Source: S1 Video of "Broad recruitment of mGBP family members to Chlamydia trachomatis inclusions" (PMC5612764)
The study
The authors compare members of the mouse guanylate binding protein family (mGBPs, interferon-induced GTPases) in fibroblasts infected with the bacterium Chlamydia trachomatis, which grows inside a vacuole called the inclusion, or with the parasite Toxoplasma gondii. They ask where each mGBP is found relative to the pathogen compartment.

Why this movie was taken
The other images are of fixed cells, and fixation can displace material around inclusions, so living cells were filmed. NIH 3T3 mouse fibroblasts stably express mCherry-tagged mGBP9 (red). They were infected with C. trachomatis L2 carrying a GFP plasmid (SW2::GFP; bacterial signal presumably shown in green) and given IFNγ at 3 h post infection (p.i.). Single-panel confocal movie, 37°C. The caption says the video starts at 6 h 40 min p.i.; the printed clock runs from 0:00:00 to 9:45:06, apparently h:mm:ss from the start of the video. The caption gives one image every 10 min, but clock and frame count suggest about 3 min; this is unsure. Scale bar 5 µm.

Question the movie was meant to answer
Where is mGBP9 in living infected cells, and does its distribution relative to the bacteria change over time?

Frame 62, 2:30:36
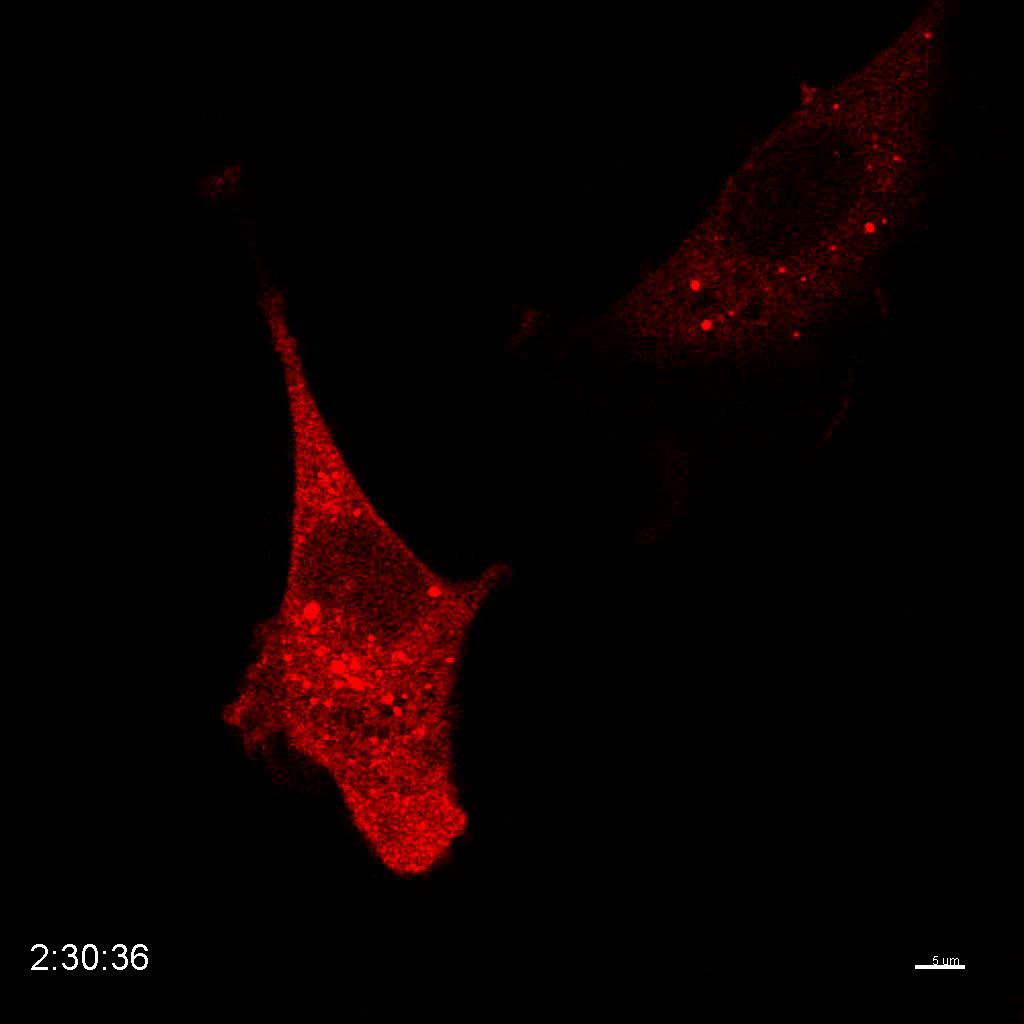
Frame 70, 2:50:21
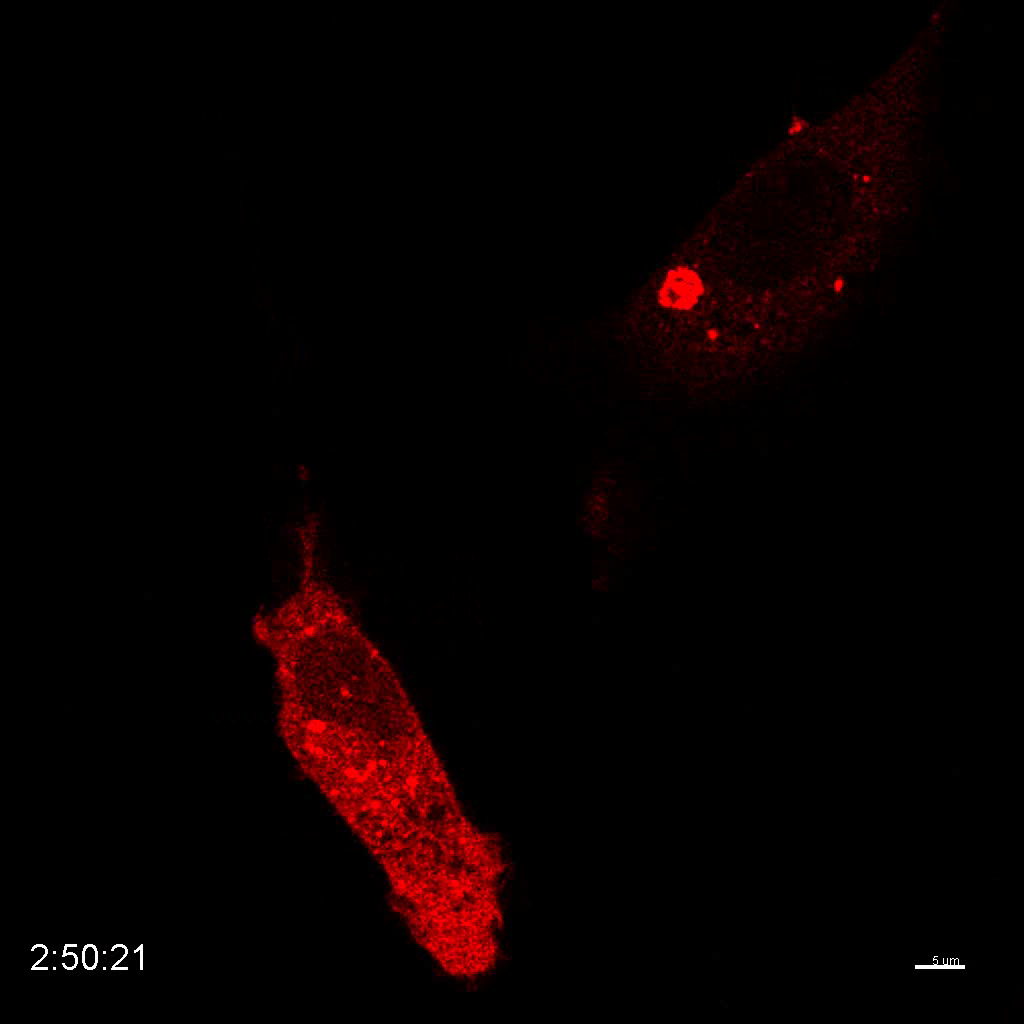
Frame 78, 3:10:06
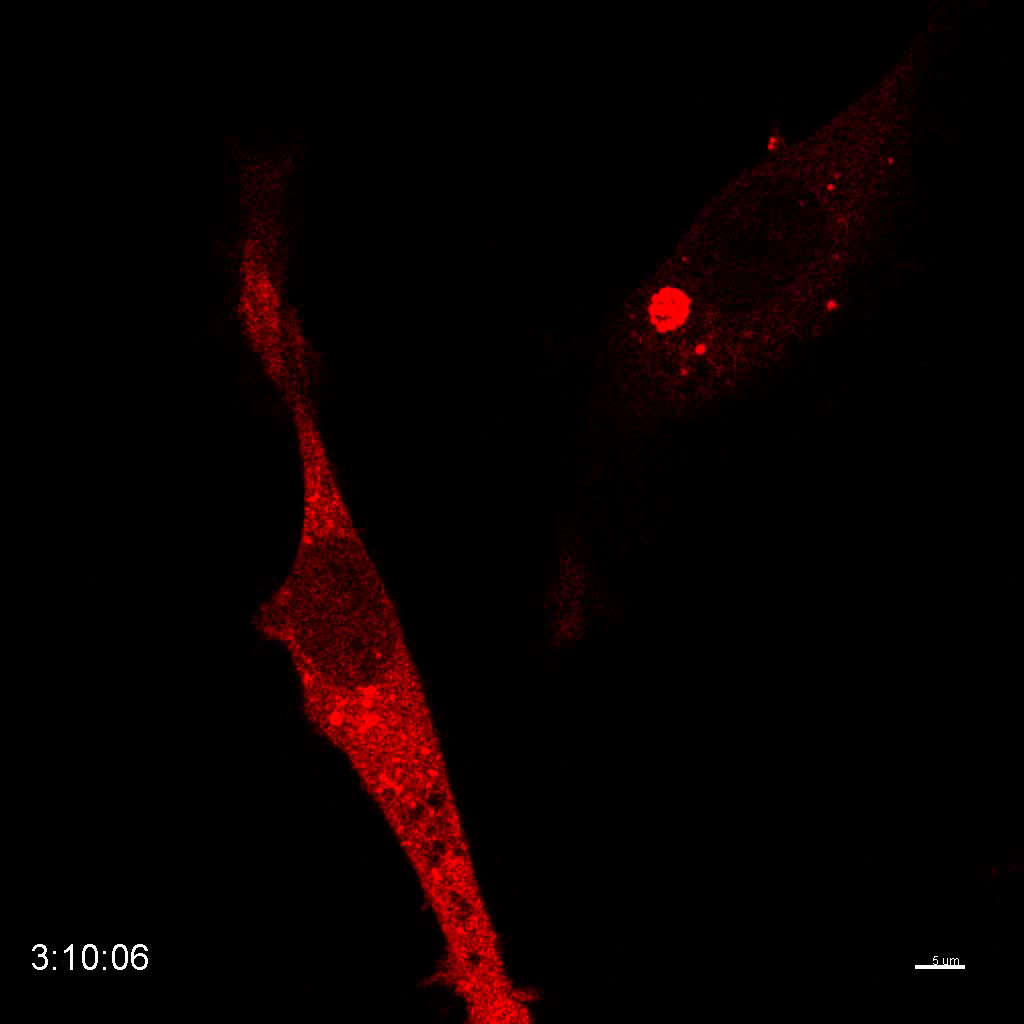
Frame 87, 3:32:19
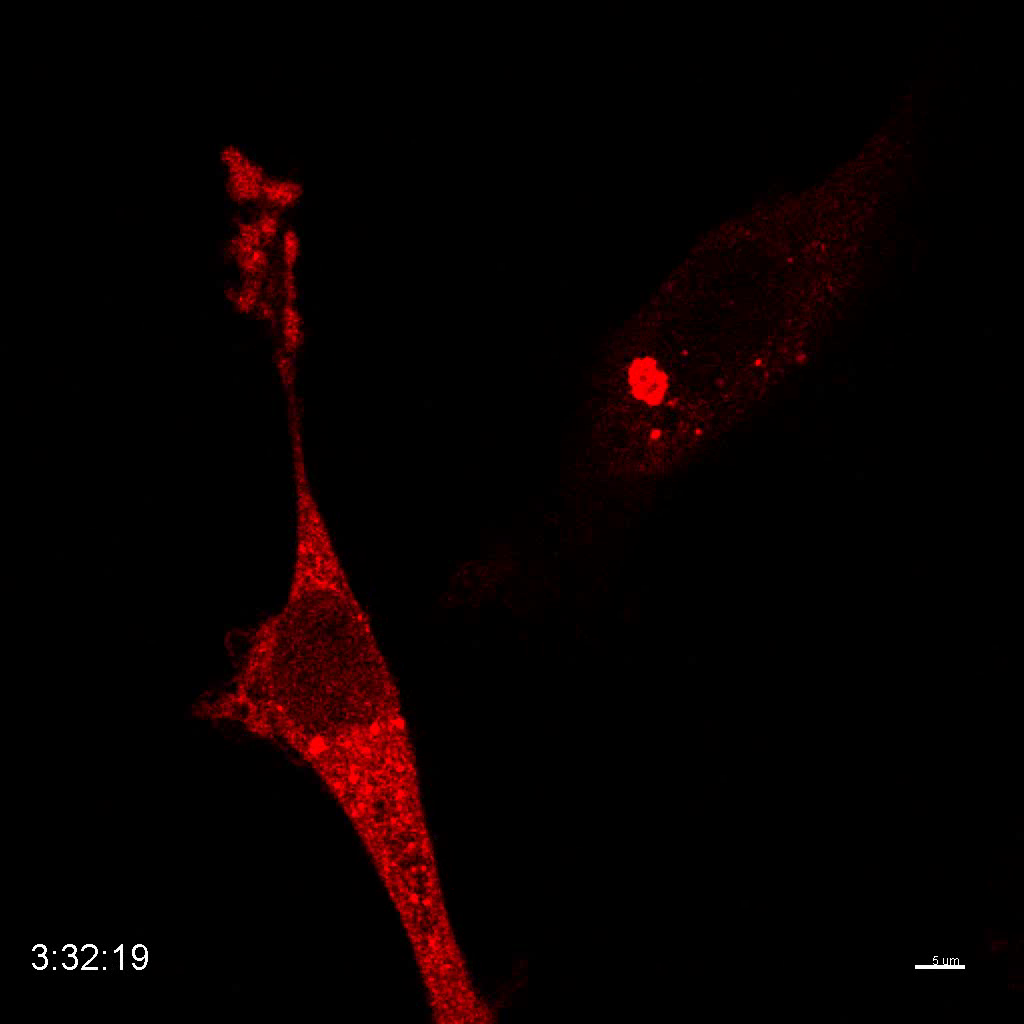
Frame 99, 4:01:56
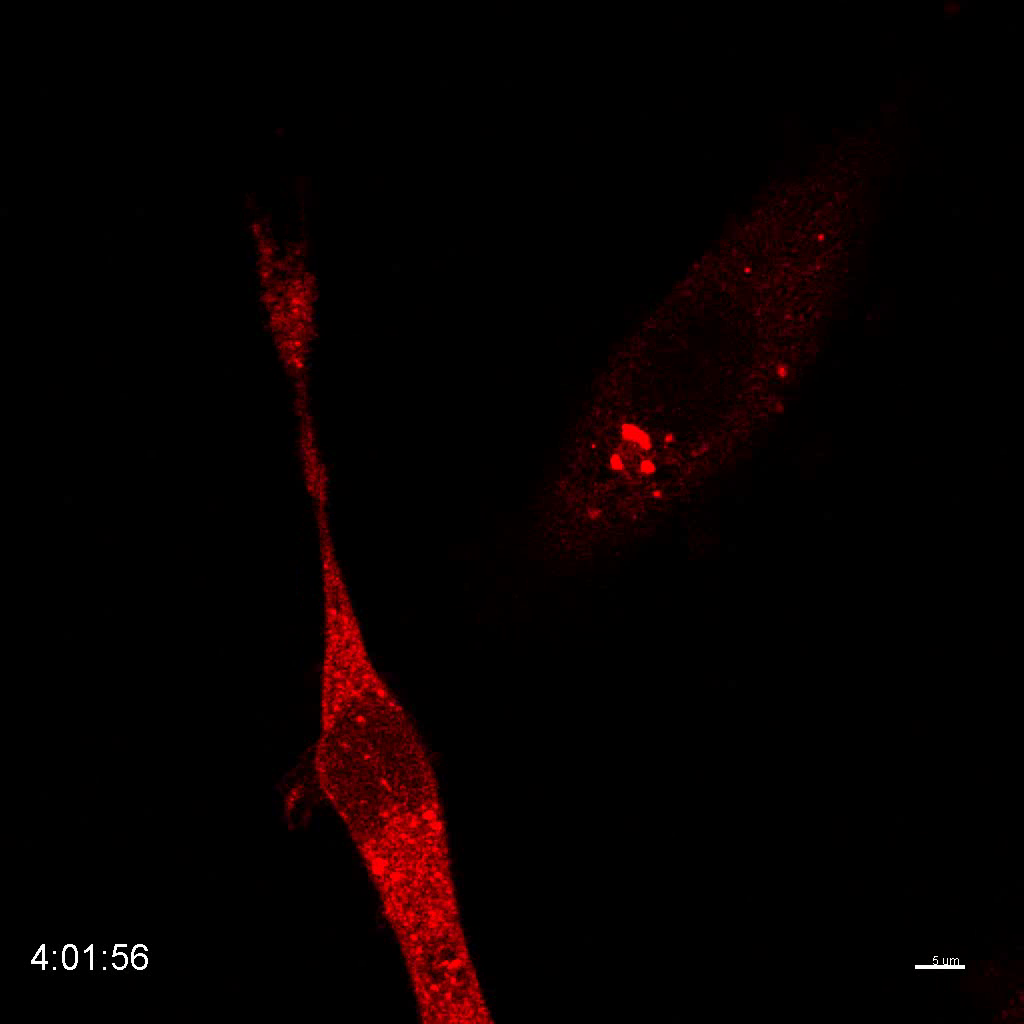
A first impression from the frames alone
MGBP9 abruptly builds a 4-5 µm rosette, which compacts, opens into a beaded ring and breaks into patches. Seen: a large punctum near mGBP9-free holes at 2:30 is replaced by a lumpy rosette by 2:40. It is compact by 3:10, lobed with gaps at 3:32, a ring by 3:52, and separate bodies around a dim core afterwards. Known: GBPs can assemble on pathogen vacuoles and damaged membranes. Inference: mGBP9 was recruited to one pre-existing compartment (damaged endolysosome, autophagic body, vesicle cluster, or an inclusion whose bacteria were lost), then the coat coarsened into patches. The order, from clumped to ring to patches, looks more like a coat remodelling than an aggregate growing. A focus change could contribute to the sudden start.

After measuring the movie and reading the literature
Immune protein coats Chlamydia vacuole, then breaks up
In one living mouse cell, a red-tagged immune protein gathers within ten minutes onto a spot where Chlamydia bacteria probably already sit, holds there for about an hour and then breaks into bright patches; the paper reports the rapid arrival and the fading, but not the patches that remain.

One event, in one of two main cells, in the paper's only movie: that is the whole sample. No z-stack, membrane marker or rupture reporter exists, so cause and mechanism are untested.

What the first reader saw is real. The movie holds 60 distinct images 10 min apart, each shown about four times, so 'abrupt' means within 10 min. At 9h10 p.i. there is a bright punctum by a small dark hole; one image later there is a lumpy rosette about 4 µm across. No earlier body exceeded 1.01 µm². It fills, its centre dims at about 10h20, and it separates into a few bodies.

The main artefact to fear was a body drifting into focus. As the rosette appeared, diffuse mGBP9 fell by 12.8% and 7.4% in successive images; no other of the 59 steps fell by more than 4.0%. Cytosol more than 13 µm away fell too, and the signal later recovered, which excludes bleaching. This looks like transfer from cytosol to a target, as shown for mGBP2 on Toxoplasma vacuoles. Against it, total in-plane signal also fell, and the neighbour was too variable to serve as a control. Clipping could hide part of the gain. A focus contribution remains possible.

The first reader proposed a pre-existing compartment but could not know which. Fig 4, the same cell, shows faint GFP-Chlamydia at the site before the coat and under it at 9h20-10h30. The compartment is most likely an inclusion, not an empty or damaged organelle. The GFP is weak and was judged by eye.

The paper states the main result: a cage-like accumulation at 9h20, reduced from 10h30, 'ultimately disappearing' at about 12 h. Fig 4 prints the rosette and lobed ring. All its other figures were opened. Left out is that bright bodies, the largest 3-5 µm² for hours, remain after 12 h; at 16h10 the marked GFP spot lies about 6 µm by eye from them. Signal between the bodies stays above that outside in 10 of 10 images, as expected if they surround a common core, but tracking of the largest body breaks at f119-131. They may be coat remnants or incoming vesicle-like structures. Ring opening is known for Irga6 at Toxoplasma vacuole rupture, though within minutes.

Verdict: a true observation, already the headline of this movie in its paper, with a small undescribed tail.

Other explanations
1. Focus drift of a pre-formed body. For: single plane, 10-min gap, total in-plane signal falls about 19% from f62 to f91. Against: the two diffuse drops at onset are the largest of 59 steps and reach far cytosol; GFP at the site before onset. A thinner section could also lower diffuse signal, and the neighbour is too noisy to exclude it. About 0.07 for the onset; about 0.35 as a contributor to ring and patch shapes.

2. Membrane-free mGBP9 aggregate. For: overexpressed, saturating. Against: opens into a ring and lies on the GFP spot. About 0.05.

3. Damaged endolysosome, autophagic body or vesicle cluster without bacteria (first reader). For: no organelle marker. Against: Fig 4 GFP. About 0.05. An inclusion inside an autophagic compartment stays possible.

4. Inclusion whose bacteria were lost. Against: GFP marked at 10h30 and a faint spot at 16h10. About 0.03.

5. For the patches: ordinary mGBP9 vesicle-like structures moving in. For: small puncta exist throughout; tracking breaks at f119-131. Against: the largest is 3-5 µm², pre-onset bodies are at most 1.01 µm².

6. Inclusion rupture tears the coat. For: ring opening resembles Irga6 on Toxoplasma vacuoles. Against: slower, tens of minutes. Untested.

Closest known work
Nearest: PMC5612764 (source, opened): the same cell and event. Recruitment, cage, ring (as figure) and fading are there. Left as new: only the patch stage, its persistence after 12 h, and the measured drop in diffuse signal, in 1 cell.

PMC4786432 (opened): live mGBP2 on Toxoplasma vacuoles starts at several sites, with reciprocal cytosolic and VLS loss; can stay over 16 h or precede disruption. Same redistribution, other protein and pathogen; makes the depletion expected.

PMC2629126 (opened): Irga6 ring on Toxoplasma vacuoles breaches and gathers at one pole in about 5 min. Similar ring opening; other GTPase family and pathogen, faster.

PMC6974569 (opened): live mGBP7 recruitment to Toxoplasma vacuoles, slower than mGBP2.

PMC2643846 (opened): IRGs on C. trachomatis inclusions, rerouted to autolysosomes; no live coat breakup in passages read.

PMC3681737 (opened): IRG/GBP targeting of Chlamydia inclusions and IRGM-stripped lipid droplets; no live remodelling in passages read.

PMC12091997 (not opened, abstract only): human GBP1 coat on bacteria, built in minutes and stable for hours.

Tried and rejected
Repeated frames: about 4 copies per image; removes the apparent 2.5-min resolution, not the event.
Bleaching: rejected, diffuse signal steps down then recovers.
Bacterial signal in the movie: absent.
Neighbour cell as control: withdrawn, too noisy (step SD 12.6%).
Mass balance: not met; total in-plane signal falls to 15.6e5 at f91.
Dim core, first test: biased to body edges. Repeated with matched edge distance: inside above outside in 10 of 10 images, 1.4-3.2; supports a common core, but added halo from several bodies is not excluded.
Continuity of patches: largest body usually moves 0.2-2 µm per step, with jumps of 3.8 and 2.4 µm at f119-131; continuity not shown.
Rosette-sized mGBP9-free hole before onset: not found.
Rosette pores: only 1-2 resolved at f66-70; no claim made.

